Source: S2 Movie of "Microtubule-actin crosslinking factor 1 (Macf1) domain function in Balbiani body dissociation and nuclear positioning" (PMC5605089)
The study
The authors study how the zebrafish oocyte becomes polarised. They look at the Balbiani body (Bb), a large granule of RNA, protein, ER and mitochondria in stage I oocytes, and at the position of the nucleus, and use mutants and cytoskeletal drugs to ask what each depends on.

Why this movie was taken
It is the solvent control for a microtubule drug experiment; the matching ovaries received nocodazole (50 µM). Small pieces of dissected ovary, mainly stage I oocytes, were embedded in low-melt agarose and filmed live by confocal microscopy in DMSO. Red is MitoTracker, which labels mitochondria and so marks the Bb; it was also used to monitor oocyte health. The yellow arrow points to the Bb. Single panel, one oocyte centred, with part of a neighbour at the lower right. 8 frames; the printed clock runs from 0 to 140 min (about 20 min per frame if evenly spaced). Imaging began within 15–20 min of adding the solvent. No scale bar; the exact fish line for this red-channel movie is not stated.

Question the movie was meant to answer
Over this period in solvent alone, what do the Bb, the other labelled mitochondria and the oocyte's overall layout look like, and does anything change?

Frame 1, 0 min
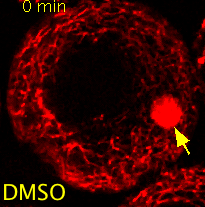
The stage I oocyte has already broken its symmetry: many of its mitochondria are packed into one compact, round Balbiani body (Bb) lying between the nucleus and the cortex. From other work, the Bb forms beside the nucleus, organised by the prion-like protein Bucky ball into an amyloid-like mass (PMC13495786), and gathers mitochondria, ER and germ plasm RNAs. It later reaches the cortex and disperses there, marking the future vegetal pole; without Macf1, which links microtubules to actin, the Bb enlarges, stays off the cortex and seems not to disassemble (PMC2924321). This Bb has already left the nucleus: the gap to the nuclear edge is about one Bb diameter and the gap to the cortex about half of one.

MitoTracker accumulates in energised mitochondria, so the strong labelling suggests a living, respiring cell. The large central region without mitochondria contains the nucleus but is bigger than it. The companion Dclk-GFP movie, apparently of this same oocyte, shows a dense microtubule band wrapped around the nucleus, and on the Bb side and below that band is also poor in mitochondria. The remaining mitochondria form a branching network of threads, many running along the cortex on the side away from the Bb, with thick clusters close to the nuclear edge. The Bb has a well-defined boundary and shows no sign of dispersing; its signal is saturated, so its internal packing cannot be judged.

Nocodazole, used on the matching ovaries, depolymerises microtubules. This oocyte receives only DMSO, so it tests whether solvent, mounting and repeated imaging alone disturb the Bb, network or nuclear position.

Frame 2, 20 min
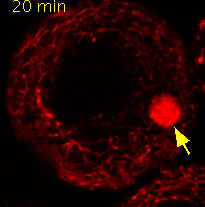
The oocyte is holding its organelles in place rather than reorganising them. The Bb remains compact, round and sharply bounded between the presumed nucleus and the cortex. Its very small shift goes along with a similar slight displacement of the cell outline, so there is no clear sign of migration toward the cortex.

The network is just as stable: the cluster on the nuclear edge and the arched bundle beside it are still recognisable after 20 min, although fine branches differ slightly. In many somatic cells mitochondria travel and remodel within minutes, so these are probably tethered or confined by cytoskeleton and ER, though brief back-and-forth movements between frames would be missed.

MitoTracker has dimmed across the Bb, network and neighbouring oocyte alike. Bleaching is the simplest explanation, but a modest loss of membrane potential or a focus change is possible. With less saturation, the Bb interior looks mottled, consistent with densely packed mitochondria rather than dispersal.

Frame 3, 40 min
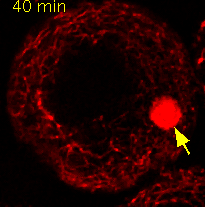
The oocyte is still maintaining its layout. The Bb remains one compact, round aggregate between the nucleus and the cortex, with no mitochondria visibly streaming out of it. Its small displacement is matched by the cluster on the nuclear edge and the arched bundle, so the whole cell has probably drifted in the agarose, rather than the Bb travelling within it.

The same branch points and bends persist in the network below the Bb, which supports tethering or confinement, although this movie does not show what holds them.

The Bb's MitoTracker signal has risen back to saturation, hiding the mottling, while the network rose only about 5% and, like the neighbouring oocyte, stays more than a third below its level at 0 min. Bleaching is irreversible, so it cannot explain the Bb's dip; a shift in focal plane, renewed dye uptake or a change in membrane potential could. For the network, which has not recovered, bleaching remains possible. The Bb's marginally wider profile goes with its brighter edge and is not evidence of growth.

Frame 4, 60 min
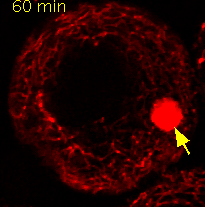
The oocyte is still holding its polarised layout after an hour in solvent, with no sign of Bb dispersal. The Bb stays compact and smoothly rounded, and its slight displacement is again shared by the cluster on the nuclear edge and the network beneath it. This is best read as the whole cell drifting, not the Bb moving toward the cortex.

The forked thread and the kinked bundle below the Bb keep their shapes and spacing, while fainter strands and puncta around them differ a little. Probably a stable scaffold of tethered mitochondria coexists with small local movements, though a slight focus change could produce the same differences.

MitoTracker labelling is rising slowly: the network brightens by about 5% over this interval, mostly on the Bb's side of the cell and hardly at all on the far side, and more of the Bb saturates. That argues against progressive bleaching or loss of membrane potential, so solvent and imaging have not obviously harmed the cell. Continued dye uptake or a slight tilt of the focal plane could cause the rise. Saturation could still hide modest changes inside the Bb.

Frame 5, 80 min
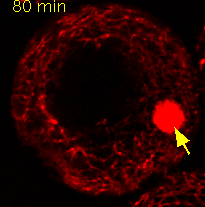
The oocyte still holds its polarised layout, with the Bb compact and smooth-edged and no mitochondria visibly spilling from it. The Bb, the cluster on the nuclear edge, the cell outline and the neighbouring oocyte all shift the same way by similar amounts. The ovary piece or stage has therefore most likely drifted, and the Bb has kept its place between the presumed nucleus and the cortex.

Within the network below the Bb, the forked thread persists, but the kinked bundle near the cortex now looks more beaded, with separate bright puncta where it was more continuous. Its mitochondria may have slid apart, constricted or divided locally, but a slight focus change could give the same look. The surrounding network keeps its threads, so there is no widespread fragmentation of the kind stressed mitochondria often show in other cells. MitoTracker labelling also holds up, which is consistent with a healthy oocyte in DMSO.

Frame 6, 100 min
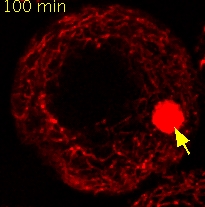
The oocyte keeps its polarised layout through another 20 min, and the Bb stays compact, round and in place between the nucleus and the cortex. No mitochondria visibly stream from it, and the gap to the cortex shows no clear narrowing, so neither dispersal nor cortical docking is under way.

Outside the Bb, the mitochondria keep the same architecture. The arched bundle below the nucleus traces continuously into its neighbouring strand again, after looking weaker and more broken at 80 min; the same connection was already visible from 20 to 60 min. The mitochondria have therefore not newly joined there: a thread that was there all along probably dips in and out of the focal plane. A faint straight thread near the nuclear edge facing the Bb is also clearer than at 80 min, and it too was present earlier.

The bundle near the cortex that became beaded by 80 min keeps its puncta in nearly the same arrangement. The beading is therefore not spreading, which weakens any concern about progressive fragmentation and fits mitochondria held locally in place, probably by the cytoskeleton.

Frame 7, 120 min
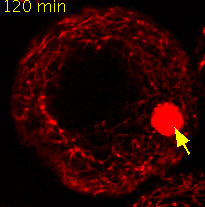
The oocyte is still maintaining its polarity rather than advancing it: after two hours in solvent, the Bb remains one compact, round aggregate between the nucleus and the cortex. The Bb shifts slightly, but the mitochondrial puncta just beneath it and beside the nearby cortex move with it. Structures on the opposite side of the nucleus move the same way but a little less, which fits the whole oocyte drifting and turning by about half a degree rather than its Bb migrating.

The network changes only in detail. The strand between the nucleus and the Bb looks brighter and more continuous, while the arched bundle keeps its overall labelling and its link to the neighbouring strand, with one stretch weaker than at 100 min. Opposite small changes in neighbouring threads suggest mitochondria moving slightly in and out of the focal plane, though small local movements remain possible. MitoTracker labelling persists throughout, so nothing suggests accumulating solvent or imaging damage.

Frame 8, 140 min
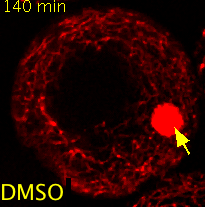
The oocyte ends the movie with the same polarity it began with: one compact, round Bb between the nucleus and the cortex, neither dispersing nor docking. Once the cell's drift is allowed for, the Bb has stayed within about 1% of the cell's diameter of its starting place, with no net approach to the cortex. The chain of mitochondrial clusters on the nuclear edge opposite the Bb and the forked thread beyond it keep their shapes and spacing over this interval, so these mitochondria are probably still tethered. The strand between the nucleus and the Bb, more continuous at 120 min, is fainter and more broken again, so it was not a lasting change; small movements or slight focus changes explain it.

MitoTracker labelling persists, so 140 min of DMSO and imaging did not visibly disrupt this oocyte. Since oocyte growth takes days or longer, the absence of Bb dispersal is expected. The matching nocodazole movie looks much the same: its Bb also stays compact and its nucleus in place, although its companion microtubule movie shows the filaments giving way to a diffuse haze. Intact microtubules are therefore probably not needed to hold the Bb over two hours; what does hold it is not shown here.

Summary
The oocyte keeps its polarity by holding two mitochondrial populations in different places: a compact Balbiani body (Bb) between the nucleus and the cortex, and a branching network through the rest of the cytoplasm. From other work, Bucky ball organises the Bb (PMC13495786), and Macf1 is needed for it to reach the cortex and apparently to disassemble (PMC2924321). This movie shows the maintenance phase only, with the Bb already about one Bb diameter from the nucleus and half of one from the cortex.

From 0 to 140 min the Bb stays single and round, with nearly constant size, and neither docks nor disperses. After correction for drift and a turn of about one degree, it stays within roughly 1% of the cell's diameter. The clusters on the nuclear edge opposite the Bb and the arched bundle remain recognisable throughout, so many mitochondria are probably tethered or confined. Fine strands vary: one cortical bundle looked beaded by 80 min, and the link from the arched bundle to its neighbour was clear from 20 to 60 min, weak at 80 and clear again at 100. Focus changes or small movements could explain both. MitoTracker signal fell by about 40% in the network and neighbour between 0 and 20 min. The Bb then returned to saturation by 40 min, while the network regained only about a fifth by 140 min, mostly on the Bb's side. Bleaching may explain the first drop in the network but not the later rise.

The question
In solvent alone, the Bb remains compact between nucleus and cortex, the other mitochondria keep their network, and the oocyte's layout is preserved. Only labelling strength and fine strands change, with small shifts shared across the cell. For overall layout in this oocyte, the movie answers clearly: comparing 0, 40, 80, 100 and 140 min shows the same Bb, nuclear-edge clusters and outline. The companion Dclk-GFP movie, apparently of the same oocyte, confirms the nucleus and shows microtubules persisting around it. In the matching nocodazole movies the filaments are lost, yet the Bb stays compact and the nucleus in place, so intact microtubules are probably not needed for this layout over two hours.

For finer behaviour it answers only partly. Saturation hides the Bb interior, 20 min sampling misses fast movement, and a single plane cannot exclude shifts in depth. Imaging began after solvent addition, and one oocyte cannot show variability.

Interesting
1. Mitochondria form persistent clusters on the nuclear edge opposite the Bb, where the companion movie shows a thick part of the perinuclear microtubule band. They might be anchored to those microtubules, or gathered at nuage, where zebrafish germ granules associate with clustered mitochondria (PMC11760641). The overlap is clear, but its cause is a guess. Imaging Vasa, microtubules and a nuclear envelope marker in 3D, with and without nocodazole, would test it.

2. The microtubule band around the nucleus holds few mitochondria on the Bb side and below, although it is dense there too. Microtubules alone therefore do not decide where mitochondria gather. Mitochondria there may be excluded by ER or other material, or may have been recruited into the Bb. I am fairly sure of the difference in this plane, not of its cause. Z-stacks with ER label and photoconverted mitochondria would separate these ideas.

3. From 20 to 140 min MitoTracker brightens by about half in the network on the Bb's side but barely on the far side, and the neighbouring oocyte does not brighten. Mitochondria near the Bb may take up more dye or hold a higher potential, but a tilting focal plane could do the same. The nocodazole oocyte also brightens, so the rise probably does not need intact microtubules. My confidence is low. Unsaturated, ratiometric TMRM imaging in 3D against a potential-independent mitochondrial marker would test it.

